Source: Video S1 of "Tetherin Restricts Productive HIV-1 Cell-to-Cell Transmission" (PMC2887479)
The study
The authors mix HIV-1-producing donor cells with uninfected target lymphocytes in culture. They test whether tetherin, a host cell-surface protein that holds newly made virions on the producing cell, affects the passage of virus between cells in contact. The viral protein Vpu counteracts tetherin, so wild-type virus is compared with virus lacking Vpu.

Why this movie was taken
It is the wild-type (Vpu-positive) live-imaging condition; a separate movie shows the Vpu-deleted virus. Donor Jurkat T cells were electroporated 18-24 h earlier with HIV proviral plasmids, including one encoding Gag-GFP (green, the viral structural protein Gag), and with centrin-RFP (red, marks the donor's centrosome). Target Jurkat T cells stably express actin-RFP (red). Single panel, spinning-disk confocal at 37°C, each frame a 2D maximum projection of a 3D stack. One stack every 20 s for 2 h; the printed clock gives time after mixing and runs from 32 to 151 min. No scale is given.

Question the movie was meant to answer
Where is Gag in the donor cell and its neighbours, and does its distribution change over time while donor and target cells are together?

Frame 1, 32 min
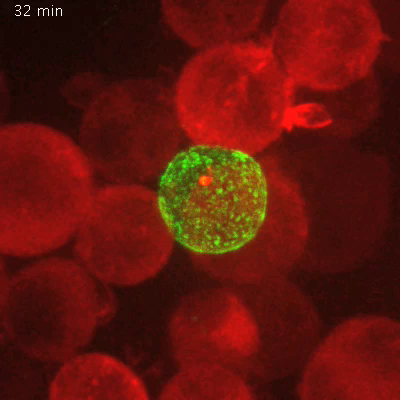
The donor Jurkat T cell is making HIV-1 structural protein and is surrounded by uninfected targets, marked by actin-RFP. Gag is made in the cytosol, then anchors in the inner leaflet of the plasma membrane and multimerises into budding particles. In other work, donor Env binding CD4 on a target can organise a virological synapse, where Gag and Env gather at the contact and virus passes across. Tetherin holds new virions on the producer's surface. Vpu, present here, counteracts it, so the movie asks where Gag goes when that restraint is weakened.

At 32 min the donor looks loaded with Gag but not clearly polarised. Gag-GFP outlines the membrane and forms many puncta across the cell, probably assembly sites or retained particles, though the projection cannot separate surface from internal pools. Gag is denser in patches on the side facing the large target above, where the donor's edge is slightly flattened, but no single cap dominates. Dimmer targets also adjoin the donor, one at its upper left and one lying across its right half in projection, probably at another depth. The centrosome, marked by centrin-RFP, lies off-centre toward the upper target; this could be early polarisation or chance. That target's brightest actin is in a protrusion away from the donor, and no target carries obvious Gag, so transfer is not yet evident.

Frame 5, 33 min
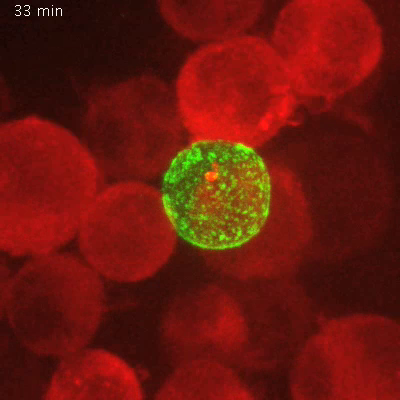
Over about a minute, the target above the donor rebuilds its actin cortex quickly, while the donor's Gag stays almost where it was. The target's looped protrusion opens into a thin arc, shrinks back, and gives way to dense actin along the flank between its neighbouring target and the donor, with a small projection left at the edge. This probably reflects ruffle retraction and new Arp2/3-driven filament assembly, which T cells do within tens of seconds while probing their surroundings. The actin does not concentrate at the donor contact itself, so it is not clear evidence of a synapse.

The donor's larger Gag patches persist beside that target, including the one at the contact's edge, as expected for membrane-anchored assemblies that move slowly. The centrosome also holds its offset toward this side, making a momentary fluctuation less likely but not showing active polarisation. No Gag has visibly passed into a target.

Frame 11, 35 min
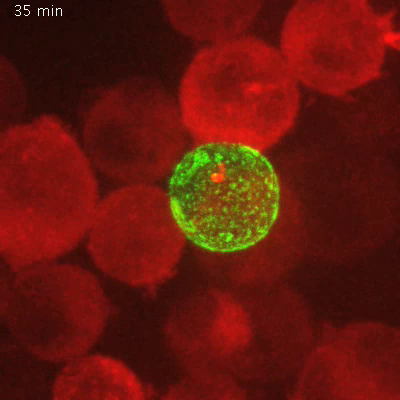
The donor may be starting to concentrate Gag where it touches a second target, the smaller cell at its lower left. The thin Gag rim there thickens within about a minute into a dense patch that persists to 35 min, while the patch at the edge of the upper contact also remains. The centrosome and the Gag clusters near it keep their places within the donor, so a large rotation is unlikely. Small assemblies have probably drifted along the membrane and merged, perhaps held by Env-CD4 binding, although a slight tilt could bring an existing patch into edge view. Gag-rich regions now face two targets, but puncta still cover the rest of the donor.

The upper target's flank actin disperses within tens of seconds, replaced by brief streaks over its body and a spike that retracts. The lower-left target ruffles away from the donor. Neither shows actin focused at its donor contact, and no Gag has clearly entered a target.

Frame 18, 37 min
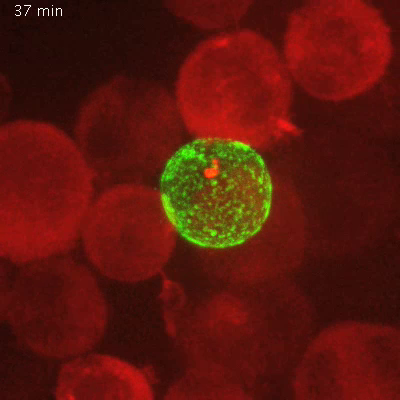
The donor holds its Gag-rich patches at both target contacts through this interval, without gathering them into one dominant cap. The patch facing the lower-left target persists as a dense strip along the membrane, so it is more than a momentary fluctuation. The upper-contact patch also remains, consistent with multimerised Gag anchored in the membrane, perhaps steadied by Env-CD4 binding. The large cluster on the donor's upper left loosens slightly, though a shift in overlapping layers could explain that. The centrosome keeps its offset toward the upper target.

The targets remodel much faster. The lower-left cell turns its ruffle into a long, thin process within about a minute; this then loops and folds, probably as actin assembly gives way to retraction. The upper target's spike also recurs on the same flank near the donor, suggesting a repeatedly active protrusion site. Both point away from the donor, so they look like general probing rather than synaptic actin. No Gag has clearly entered a target.

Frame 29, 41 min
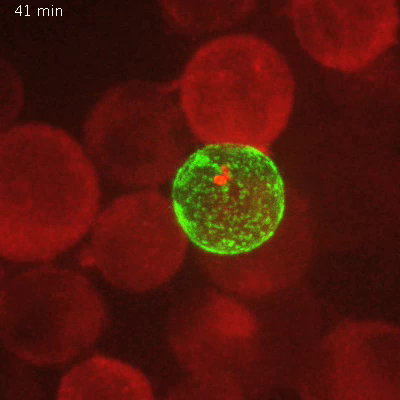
The donor keeps both target contacts, and its Gag is still split among several membrane patches rather than gathered into one cap. The strip facing the lower-left target remains dense and may be slightly broader, now steady for about six minutes, as expected for multimerised Gag held in place, perhaps by Env-CD4 bonds across the contact. The upper-contact patch also keeps its place and brightness on the donor's shoulder, with only a slight broadening just before 41 min. The upper-left cluster is compact again, so its earlier loosening was not the start of dispersal. The centrosome keeps its place relative to these clusters, which argues against a large donor rotation.

The upper target shifts its protrusive activity around its cortex: the flank spike thins and disappears by 40 min, while brief projections form on the opposite side. At 41 min a small actin-rich lip borders the donor's upper Gag patch, but it is too new to call synaptic. The lower-left target has retracted its long process. No Gag has clearly entered a target.

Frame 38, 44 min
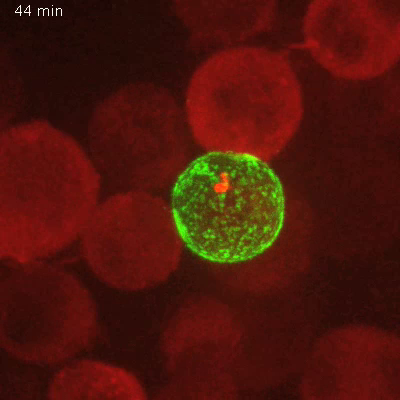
The donor holds its Gag in place at the upper contact while the target there quiets its cortex. The dense strip under the target's edge keeps the same position and breadth from 41 to 44 min and brightens by only about 5%, so new recruitment is slight at most. The target's actin-rich lip pushes out along the donor's shoulder at 41-42 min, then draws in, leaving the target resting on the strip. Anchored, multimerised Gag is expected to stay put in this way, and Env-CD4 bonds may help hold it, though the movie does not report Env.

The lip did not mature into lasting synaptic actin: this target's spikes and ruffles fade by 43-44 min, leaving a smoother, rounder cell. The lower-left target also retracts its ruffle, while the Gag strip facing it persists. The donor's centrosome stays offset without moving closer to either contact. Faint specks at the targets' edges are too weak to call transferred Gag.

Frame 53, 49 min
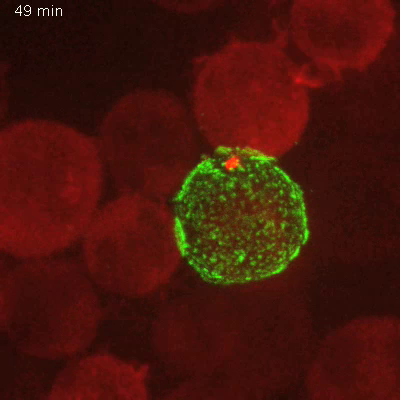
The donor has begun to polarise toward the upper target, in one abrupt step. It stays round until 47 min, then its outline widens by about a sixth within 20 s and by about a third by 49 min, becoming angular and flattening against that target. In the first 40 s its centrosome roughly halves its depth beneath this contact, from nearly a third of a cell diameter, and stays there at 49 min. The upper-left Gag cluster and the lower-left strip roughly keep their places, so rotation alone is unlikely. At immune synapses, anchored dynein pulls the centrosome in (PMC6608937), and HIV-1 synapses also reorient it (PMC3164651), so contact signalling may drive this. The shape change is simultaneous, however, so it could have helped displace the centrosome.

Gag haze inside the donor dims by about a quarter while total signal barely changes, so the cell is probably spreading thinner or swelling. Gag at the upper contact spreads from a short strip into several dense segments, some bulging toward the target; closer apposition may also expose more membrane edge-on. The opposite edge loses Gag density, while the lower-left strip persists. The upper target resumes spiking, mostly away from the donor, without an actin focus at the contact. Faint specks at its edge remain too weak to call transfer.

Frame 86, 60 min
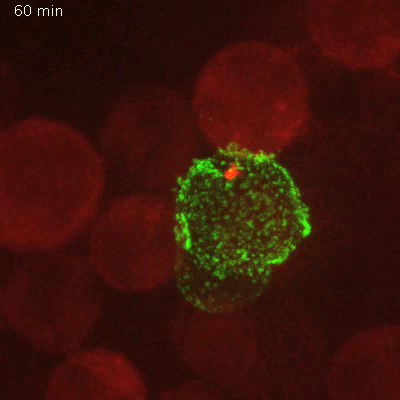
The donor now looks polarised along an axis, with its centrosome near the upper target and a new lobe growing from the opposite end. The lobe appears by 51 min, grows fastest over the next couple of minutes and is still creeping outward at 60 min. That is too long-lived for a typical single bleb, so it could be a leading-edge-like protrusion, but its smooth, rounded rim also fits a large, stable bleb; donor actin is unlabelled. It carries only sparse, dim Gag puncta, suggesting that membrane advances faster than Gag assemblies spread into it. In other work, polarised T cells concentrate Gag and the centrosome at the rear, which can engage targets, while the leading edge lacks membrane Gag (PMC2965768).

At the upper contact, Gag-bearing membrane pushes out as a knobby finger at 51-56 min, then settles by 58-60 min into a ragged band overlapping the target's edge. The lower-left strip bulges by 52 min and gains a fainter outer layer. Another dense patch forms on the donor's right edge. A dimmer target lies partly beneath that side, so contact with it may explain the patch, although the projection cannot show whether they touch. The centrosome sits slightly deeper than at 49 min. Specks recur at the upper target's left edge, but transfer remains unproven.

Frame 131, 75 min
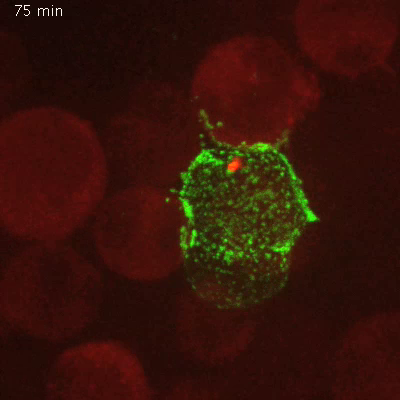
The donor is extending Gag-bearing membrane around the upper target, giving the clearest candidate so far for transfer. The ragged band at this contact opens into loops by 62-65 min, and a thin process climbs the target's right flank. From 70 min, a beaded strand also grows up the left flank, with separate Gag puncta beside it by 75 min. Env-CD4 adhesion probably helps these processes cling to the target. The isolated puncta could be released virions, as Vpu activity would favour, or beads on donor tethers too thin to see; uptake is not shown. Most Gag remains on the donor, and target actin does not focus at the contact.

The centrosome stays close beneath this contact, supporting lasting polarity. The opposite lobe broadens and its neck widens, but it remains Gag-poor, so the membrane domains are still distinct. On the donor's right, the dense patch is drawn into a point, perhaps by adhesion or cortical tension. A few Gag puncta also project toward the lower-left target by 72-75 min.

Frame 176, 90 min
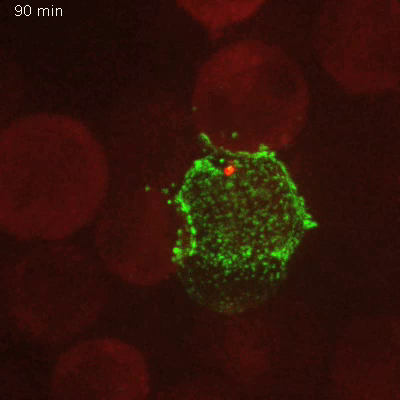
The donor is now shedding or extending Gag onto two targets. At the lower-left contact, the dense strip thins into a row of beads from about 85 min, while larger puncta cluster in an outer layer overlapping that target. Higher on the same side, a few puncta spread from the donor, and by 85-90 min one lies well clear of it, over the target's upper edge. This could be virions leaving anchored assemblies and sticking to target CD4, as Vpu activity would permit, though unseen tethers remain possible and a projection cannot show uptake.

At the upper target, the right-flank process reaches a faint, separate Gag clump at 82-85 min that is gone by 87-90 min, leaving a knob at the contact. The left strand smooths, then shortens, so these extensions are reversible. Isolated puncta remain beside or over this target, whose cortex is smooth without focused actin. The donor's centrosome stays beneath the contact and its opposite lobe stays Gag-poor, so polarity holds, while most Gag remains on the donor.

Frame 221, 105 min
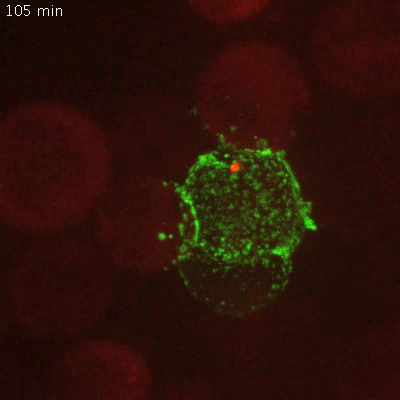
The donor is probably passing Gag to the lower-left target, in the movie's strongest case so far. A bright Gag body stands out from the outer cluster there by 92 min, separates by about 100 min, and lies well clear over the target by 105 min. Meanwhile the donor's beaded edge becomes a smooth arc, with a separate row of Gag puncta facing it across a gap. Virions or Gag-bearing membrane released with Vpu's help may be sticking to target CD4, then moved by its cortex. A thin tether remains possible, and the projection cannot distinguish surface binding from uptake. The outlying puncta higher on this side behave differently: from 100 to 102 min the inner one merges with the donor's edge and the farther one draws in after it, so both were probably strung on a donor process.

At the upper target, an isolated punctum persists for 15 minutes while the left strand breaks into dim puncta and a faint clump forms outside the right side of the contact. The centrosome stays beneath this contact. The opposite lobe remains sparse but gains discrete rim puncta from 97 min, suggesting that Gag drifts in or newly assembles there.

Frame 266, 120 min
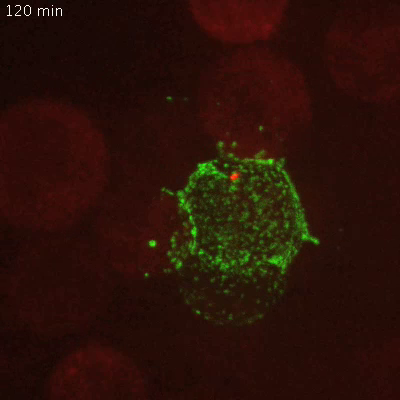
The lower-left target now probably holds donor-derived Gag. The bright Gag body moves farther out by about 110 min, then nearly keeps its place over this target to 120 min, creeping only slightly toward the cell's middle. A free virion would diffuse away within seconds, so the body is attached, perhaps to target CD4 or inside the cell; a thin tether is still possible. Meanwhile the donor's smooth arc of Gag breaks into beads by 120 min and the outer puncta crowd its lower end.

Tethers remain plausible for other outlying Gag: puncta higher on this side, apparently separate at 111 min, join a thin, beaded process within about two minutes. At the upper contact, the left strand re-forms and breaks up again, while one punctum moves slowly outward from that target's left edge until 115 min, then stops at the upper margin of a dimmer neighbouring target. It may have bound that cell, though the projection cannot show whether they touch. The donor's right-hand patch thins to a spike over the dimmer target lying partly beneath that side.

The centrosome stays beneath the upper contact. The opposite lobe gains scattered Gag but remains sparse, so polarity persists.

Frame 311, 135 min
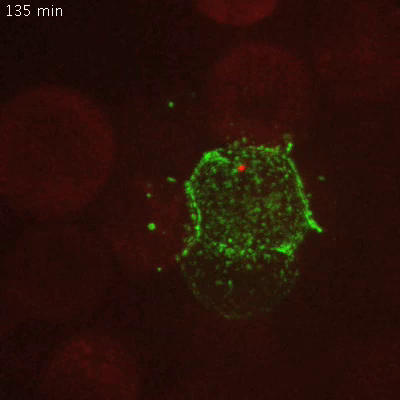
The donor is consolidating its Gag at the lower-left contact, while the bright Gag body remains with the target. From about 125 min the outer cluster thins and draws in, leaving by 132-135 min a nearly continuous Gag arc with a few beads and a short stub. The Gag seen over the target does not rise to match, so many outer puncta probably sat on donor processes that retracted, although some could have been released. The body does not follow them back. It shifts between 120 and 127 min from about a third of a target radius off-centre to near the middle of the target's outline, then stays there to 135 min. Movement independent of the donor's edge favours attachment to or uptake by that cell, perhaps with transport along its cortex. The thin process above leaves a detached rod by 135 min, perhaps after its tether broke or dimmed.

On the upper target, a punctum appears to cross to the right edge by 127 min, then fades, perhaps carried by the target's cortex. The left strand shrinks while a knobbed process grows from the donor's right shoulder. The centrosome and Gag-poor lobe keep the donor's polarity.

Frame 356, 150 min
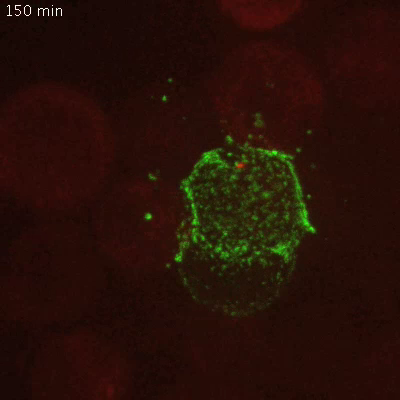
The donor now probably gives Gag to the upper target as well. The faint Gag clump stays beside the tip of its right-shoulder process until about 145 min, then separates and moves over this target by 150 min, while the process shrinks away. A dark gap already parts the clump from the main contact by 141 min, so any link was by then thin. Probably the neck broke and target adhesion or cortical flow carried the fragment, although an unseen tether or simple surface attachment remains possible. Another isolated punctum sits near this target's right edge from about 141 min.

At the lower-left target, the bright Gag body stays within about a fifth of a target radius of the middle of that cell's outline, as it has since about 127 min. The rod above stays detached and drifts farther from the donor, favouring true separation. Below it, however, an outlying punctum becomes linked to the donor by a beaded process at 142-145 min and then draws in, so some isolated-looking Gag is tethered. The consolidation noted at 135 min does not last: ragged Gag loops return at this contact by 147-150 min.

The centrosome stays beneath the upper contact and the opposite lobe stays Gag-poor. Most Gag remains on the donor, so any transfer is partial, and uptake is unproven.

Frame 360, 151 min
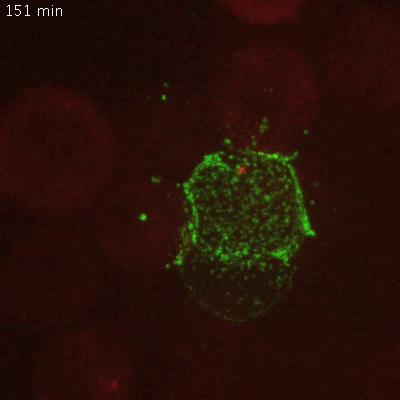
The donor ends the movie still polarised, with most Gag retained and only small amounts over its neighbours. The centrosome remains beneath the upper contact and the opposite lobe stays Gag-poor.

At the donor's right shoulder, a punctum that looked isolated at 150 min joins a short spike within about 20 s, so it was probably on a donor process. The Gag clump over the upper target stays outside the donor but stretches into a looser string, with small puncta lining up between it and the contact. That weakens the case for clean separation; a thin tether now looks as plausible as a carried fragment.

The bright body over the lower-left target steps slightly outward, then holds, without matching movement of the donor edge. It remains the best transfer candidate, probably held by that target, though uptake is unproven. Vpu-positive conditions thus permit partial apparent transfer here, but the companion movie of a Vpu-deleted donor also shows Gag puncta over targets, so such puncta alone do not show Vpu's contribution.

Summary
The donor Jurkat cell makes HIV-1 Gag, which anchors and multimerises at the plasma membrane. In other work, Env-CD4 binding organises contacts where virus passes to targets, and Vpu relieves tetherin's hold on new virions. At 32 min the donor is round and carries Gag puncta all over, with patches toward the upper target. By 35-41 min a dense Gag strip also faces the lower-left target. At 47-49 min the donor abruptly enlarges in outline by about a third and flattens against the upper target, and its centrosome moves beneath that contact, where it remains. A Gag-poor lobe grows from the opposite end from 51 min. Gag-bearing processes extend over the upper target at 62-75 min. A bright Gag body separates toward the lower-left target at 92-105 min, shifts to the middle of that cell's outline by about 127 min and stays near there to 151 min. Many processes form and retract, so some outlying Gag is tethered. Most Gag stays on the donor. Target actin never visibly focuses at a contact, though actin-RFP dims too much to judge this late on.

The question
The movie answers this partly. Donor Gag clearly changes from puncta around a round cell (32 min) to dense patches at two contacts (41 min), then to ragged, projecting contacts and a sparse opposite lobe (60 min). It never becomes a single cap; the right-hand edge, which lies over a dimmer target, also gathers Gag. Neighbours carry no clear Gag early; by 120 and 151 min, separate Gag lies over the lower-left target, over or near the upper target, and over or at the margin of a dimmer target at the upper left. The bright lower-left body is the best case for transfer. Projection and unseen tethers leave uptake unproven, and dimmed target actin obscures late cell borders. The companion Vpu-deleted donor stays round, without a lobe, yet Gag puncta also appear over its targets. With one donor each and a display change midway through that movie, the pair cannot show Vpu's effect.

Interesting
1. The centrosome settles at the upper contact, yet the best transfer candidate leaves the lower-left one. Centrosome polarity may not be needed for local release. The mismatch is visible, but its meaning is uncertain from one cell. Test: inhibit dynein or microtubules and score Gag transfer per contact.

2. The lobe stays Gag-poor for about 100 minutes while remaining joined to the Gag-rich body. A membrane or cortical barrier, or rearward flow, may limit Gag entry; whether the lobe is a leading edge or a large, stable bleb is also open. I am confident of the difference, not the cause. Test: photoactivate Gag beside the neck, with a membrane dye, an actin marker and myosin inhibition.

3. At 47 min the donor's outline grows by about a sixth within 20 s, its internal Gag haze dims, and its centrosome moves to the contact within 40 s. Contact signalling could drive all three, or sudden spreading or swelling could carry the centrosome along. I am confident of the timing, not the order of cause. Test: image donor volume and calcium at faster intervals, with and without Env or dynein inhibition.

